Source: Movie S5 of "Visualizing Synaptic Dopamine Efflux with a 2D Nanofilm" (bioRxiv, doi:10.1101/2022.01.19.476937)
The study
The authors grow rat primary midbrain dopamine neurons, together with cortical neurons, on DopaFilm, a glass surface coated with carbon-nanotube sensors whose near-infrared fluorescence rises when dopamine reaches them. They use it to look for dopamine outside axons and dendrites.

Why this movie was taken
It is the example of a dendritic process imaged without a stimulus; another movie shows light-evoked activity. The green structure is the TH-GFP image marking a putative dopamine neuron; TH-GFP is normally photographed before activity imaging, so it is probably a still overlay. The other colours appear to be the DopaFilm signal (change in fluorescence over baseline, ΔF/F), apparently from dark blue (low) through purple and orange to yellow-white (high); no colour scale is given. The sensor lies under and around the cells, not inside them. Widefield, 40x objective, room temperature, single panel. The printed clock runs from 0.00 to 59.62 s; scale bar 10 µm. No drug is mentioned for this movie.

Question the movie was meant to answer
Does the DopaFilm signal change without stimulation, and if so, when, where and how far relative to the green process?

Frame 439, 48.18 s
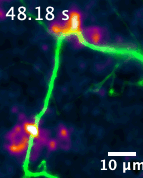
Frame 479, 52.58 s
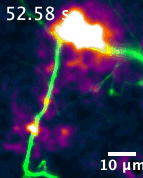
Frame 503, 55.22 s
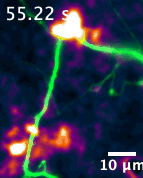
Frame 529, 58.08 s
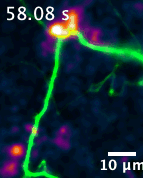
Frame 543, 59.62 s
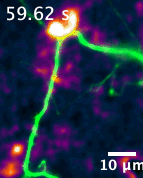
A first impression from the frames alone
The bend is several separable release points whose dominance flips between events. Seen: the event at 1.65 s is brightest at the corner; 11.88 s is centred on the apex with a lobe projecting away from the shaft; 21.56 s starts on the thick-segment side; 38.06 s starts as a small spot on the outer bend. In decay, the apex lobe is the last saturated part at 47.63 s while the corner is much weaker, but at 58.08 s the corner is the last saturated part and the lobe is weaker. Inference: fixed sensor gain can set a pattern but cannot reverse the ranking of two patches, so at least two, probably three, sources lie within about 10 µm and can fire independently. The apex lobe extends several micrometres from the shaft with no visible labelled process, so one source may not be this dendrite. The notes name the corner as preferred but do not describe the flip or the recurrent off-shaft lobe.

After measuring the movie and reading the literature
Two nearby dopamine spots on one dendrite alternate
At one bend of one dopamine neuron's dendrite, 4 of 9 readable flashes rose most at the corner and 5 rose most at the outer bend about 8 µm away, so at least two spots release separately there, as the authors' own figure largely shows; the lobe beside the dendrite never led.

The dopamine signal at this dendritic bend does not behave as one unit. Of 11 bend onsets, two were hidden by display clipping. In the other nine, the first third of a second rose more at the corner in four and more at the outer bend, about 8 µm away, in five. The clearest cases are a corner-only start at 1.21 s and outer-bend starts at 21.45 and 38.06 s, with the corner following 0.5-0.8 s later. The split is not always sharp: in four of seven timed events the order differs by only one or two frames, and the 30.69 s rise follows an event on the shaft outside the bend.

A single source under uneven film would give a fixed pattern. Simulated with clipping and doubled noise, it never matched the corner-outer reversals (0 of 1000). It matched the corner-lobe reversals in 35 of 1000, so the flip stressed by the first reader is the weaker part. I conclude that at least two zones release separately at this one bend. That they are vesicle release sites of this dendrite is untested: raw unclipped data, a gain map, TTX at this site and staining of the bend were unavailable.

The lobe is probably a responsive patch fed by several zones. It led none of the nine onsets and never jumped alone, although the same test found solo jumps at the corner and outer bend. The authors' decomposition joins it to the corner. Against this, corner and outer bend predict it only moderately (R2 0.67), and it exceeds the prediction by 0.22 at 47-50 s. A separate source remains possible, about one in five.

Elsewhere, reversals between close hotspots occur in 14 of 18 pairs around an unstimulated soma (S6), 25 of 44 in axons under TTX (S3), 10 of 117 in stimulated axons (S2) and about 1 of 20 on a stimulated dendrite (S4). The pairs overlap, and S2 still exceeds its noise null, so this is supporting evidence only.

Most of this is in print. Fig S10A shows this field with the bend divided into components, and the text speaks of clustered active zones. Figs 2F, S7 and S12 plot neighbouring sites with different timing in other fields. The eLife version (PMC9363124) repeats the claim. Only the event-by-event count and the lobe are additional.

One caution: Fig S11 session 3 appears to be this recording and marks a stimulus near 15 s. The right side of the movie jumps at 14.74 s and the bend barely responds, so the movie is probably not wholly unstimulated.

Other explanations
1. One source plus fixed uneven gain, noise and clipping: about 3%; simulated null 0/1000 for corner-outer. Uneven gain itself is real (10 µM wash, Fig S2A) and may set the patch shapes.
2. One source with slow or nonlinear sensor patches: about 4%; a fixed slow patch should always lose last, but the survivor changes. A nonlinear model was not simulated.
3. Lobe is its own source, perhaps an unlabelled process: about 0.25. For: local maximum at 47.5-50 s, residual +0.22. Against: never leads (0 of 9), no solo jump, authors' shared component. The authors state no axons tracked with dendrites, but no image of this bend is shown in the figures viewed.
4. Dopamine from a neighbouring site spreading into the bend: happens at least at 30.58 s, where a shaft event comes first; cannot explain onsets confined to corner (1.21 s) or outer bend (38.06 s).
5. The fine process at the corner makes the corner events: open. ROI 6 in Fig S11, apparently farther out on it, has different event times, which does not exclude a local site.
6. Sensor drift or baseline error: unlikely because ranks alternate; the green layer is a still, so its lack of movement does not test this.

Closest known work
Nearest: PMC9363124 (eLife version of the source; passages opened). Same: NNMF components along this dendrite, clustered active zones, 'temporally uncorrelated' stochastic events. Different: no reversal of dominance at the bend in the passages read. Left as new: only the event-by-event count at this bend (4 corner, 5 outer of 9) and the note on the lobe.
In the preprint itself, Fig S7, Fig 2F,G and Fig S12D plot neighbouring dendritic or perisomatic ROIs with different event times in other fields; Fig S5 separates four putative axonal sites within about 10 µm, one active in TTX. Same kind, other places.
PMC6754207 (passages opened): RIM needed for evoked but not spontaneous somatodendritic release; supports secretory sites, does not image them.
PMC13632744 and PMC6324876: search openings only, not opened; axonal release sites/hot spots.

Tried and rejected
One template scaled in time: 8.7% unexplained and one-source null 0/1000 for corner-outer. Three independent sources: not established, since NMF misfit falls smoothly (4.6, 3.4, 2.8, 2.3% for 2-5) and component borders move. In the 5-component fit a lobe-peaked part loads 0.94 on the corner, against lobe independence. Solo lobe jumps: none. Decay constants: vary by event (corner 0.76-3.7 s, lobe 1.14-2.59 s) and are affected by overlap and clipping; not used. Using S2 and S4 together as clean negative controls: narrowed, because S2 still exceeds its null (10 against 1.85). First onset montage failed and was redone.

